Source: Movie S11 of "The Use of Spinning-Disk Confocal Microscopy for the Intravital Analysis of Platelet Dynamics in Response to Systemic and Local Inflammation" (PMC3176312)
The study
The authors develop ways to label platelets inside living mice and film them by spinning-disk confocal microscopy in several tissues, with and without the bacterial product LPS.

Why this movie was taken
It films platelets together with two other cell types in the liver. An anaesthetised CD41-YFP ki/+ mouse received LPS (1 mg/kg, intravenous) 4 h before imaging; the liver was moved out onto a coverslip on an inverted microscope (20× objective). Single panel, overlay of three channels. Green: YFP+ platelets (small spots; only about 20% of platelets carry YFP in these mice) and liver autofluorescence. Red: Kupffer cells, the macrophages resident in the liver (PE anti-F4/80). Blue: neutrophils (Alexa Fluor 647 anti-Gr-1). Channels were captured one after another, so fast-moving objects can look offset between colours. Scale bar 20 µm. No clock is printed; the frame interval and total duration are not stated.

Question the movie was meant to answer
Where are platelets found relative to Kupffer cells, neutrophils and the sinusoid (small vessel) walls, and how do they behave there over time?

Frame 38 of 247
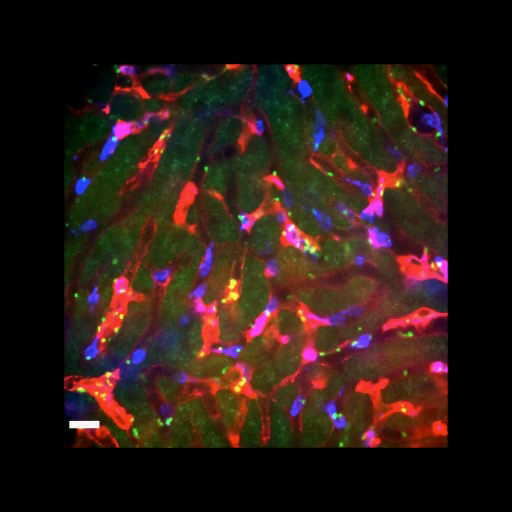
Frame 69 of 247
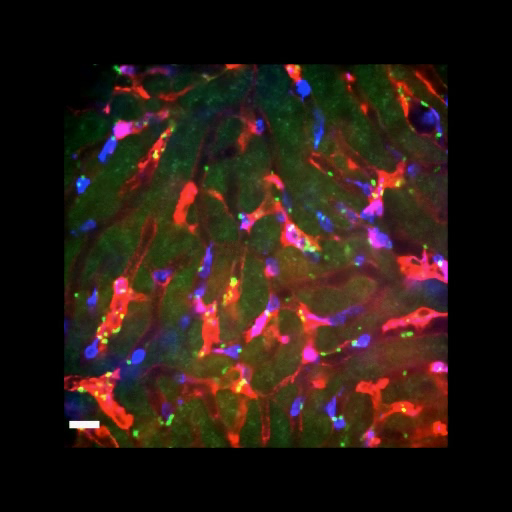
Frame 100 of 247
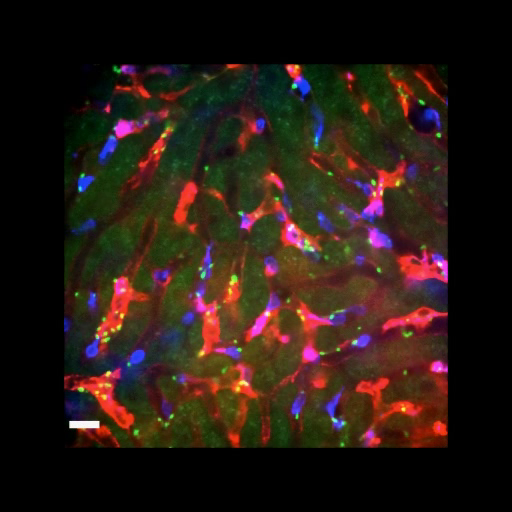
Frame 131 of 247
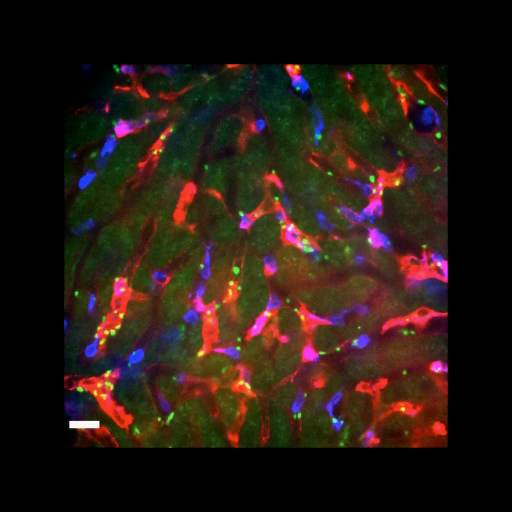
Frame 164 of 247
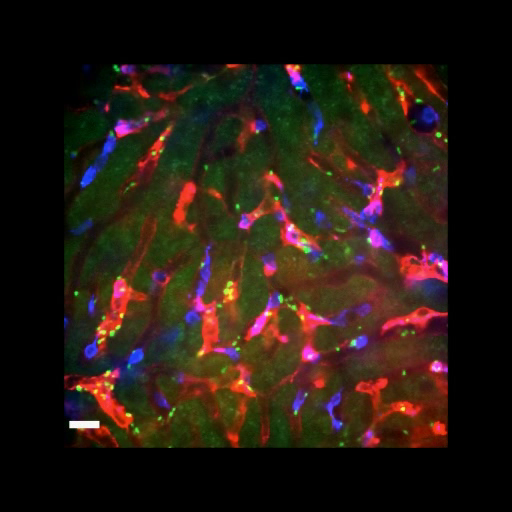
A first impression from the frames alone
A platelet cluster appears to shuttle repeatedly between one macrophage body and the adjoining narrow vessel. Seen: signal extends away from the body near frames 49-56 and pulls back by 63-69. It lies outward in the narrow sinusoid at about 104-131, back on the body at 139-166, then outward again at about 187-201. The notes treat each step separately. Inference: repeated out-and-back motion differs from one-way drag by flow. It could come from a tethered aggregate swinging with local flow reversals, from a macrophage process extending and retracting, or from repeated loss and capture at two sticky sites.

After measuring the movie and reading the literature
Platelet clumps leave one macrophage edge, no shuttling
On one liver macrophage in an LPS-treated mouse, platelet clumps twice crept off the same edge into the narrow vessel and vanished; only one moment could be a return, so repeated shuttling is not supported.

What cannot be settled comes first: flow direction and platelet identity are not measured, and most platelets carry no YFP. Everything below concerns one Kupffer cell, two clump losses and one movie.

The first reader thought a platelet clump repeatedly left this cell for the narrow vessel above and came back. The movie is about 41 images, each held six frames. The outward part is real. From the first image to frame 132 the lead clump crept about 10 micrometres off the upper end of the cell, with 15 outward and 4 tiny inward steps. Tissue drift and focus do not explain it, and the F4/80 edge moved steadily the other way, so a macrophage arm swinging out and in does not either.

The return part mostly fails. The supposed first excursion (frames 49-56) is platelets appearing at the opposite, lower-left end. By frame 138 the upper clump had vanished and a cluster appeared at that lower end, 21 micrometres away. It stayed on the body to frame 180; by frame 186 signal had moved to the upper edge, crept out, and was lost by frame 210 with nothing regained on the cell. One of two losses could therefore be a return.

In that one step none of 13 linked nearby spots moved down and two moved up; a platelet beyond the outer end of the vessel was released upward. This argues against local flow reversal. Evidence the other way: arrivals that large occur in only 4 of 40 steps, so coincidence with the loss is unlikely by pure chance, though an arrival might dislodge the clump; and the signal lost and later regained at the edge match. I put one-way loading and shedding at about 70% and a single recoil at about 25%.

It is not shown to be common here. Of 24 other F4/80 bodies, three had a large loss, none a clear creep-and-shed; one smaller loss resembled it. In Movie S7 a clump on a neutrophil shows the extend-and-drop pattern at least twice; the single regions inspected in S10 and untreated S9 do not.

The source paper already describes aggregates expanding on the downstream edge of neutrophils and tearing off, and shows this field as a still. What remains is one Kupffer-cell instance of a published behaviour. Photomarking the clump with fast tracer imaging would decide the doubtful step.

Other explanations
(a) Same clump recoils once at t21-t22, by tether or local flow reversal, and is exported again at t30: about 25%. For: matched brightness, simultaneous loss and gain, rarity of such gains. Against: a 21 um jump in one interval past its old anchorage, no downward neighbour movement, some upward. (b) Macrophage process extending and retracting: about 3%; edge trend is opposite and monotonic. The retreating edge can exaggerate 'outside' but not the 10 um displacement. (c) Drift or focus: about 2%.

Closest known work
Nearest: PMC3176312 (opened), the source paper: same edge extension and tearing off, on neutrophils; left as new is one instance on a Kupffer cell with per-image tracking. PMC8976409 (opened, review): cites Kubes et al. on platelet touch-and-go with Kupffer cells via GPIb-VWF turning to sustained binding after bacteria; no edge drag or shedding in the passage; primary paper not opened. PMC1550823 (opened): platelet rolling and sticking in septic rat liver vessels. PMC8564511 (opened): Kupffer-cell CLEC4F clearance of desialylated platelets. PMC6763557: shear-dependent aggregation review, not opened.

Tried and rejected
Streaks as a flow-direction test: no polarity within one exposure. Brightness conservation as identity test: inconclusive at t22, informative only at t34. Edge-versus-front correlation (r = -0.12) includes a bad t0 front reading and is not relied on. First field-wide loss detector found zero events but also missed both target losses, so its negative was discarded; the repaired one recovers both. First lead-blob track used varying crops and was replaced. S7 automated step counts are noisy and unused; S7 is judged from the kymograph. First thumbnail scale was wrong (corrected).

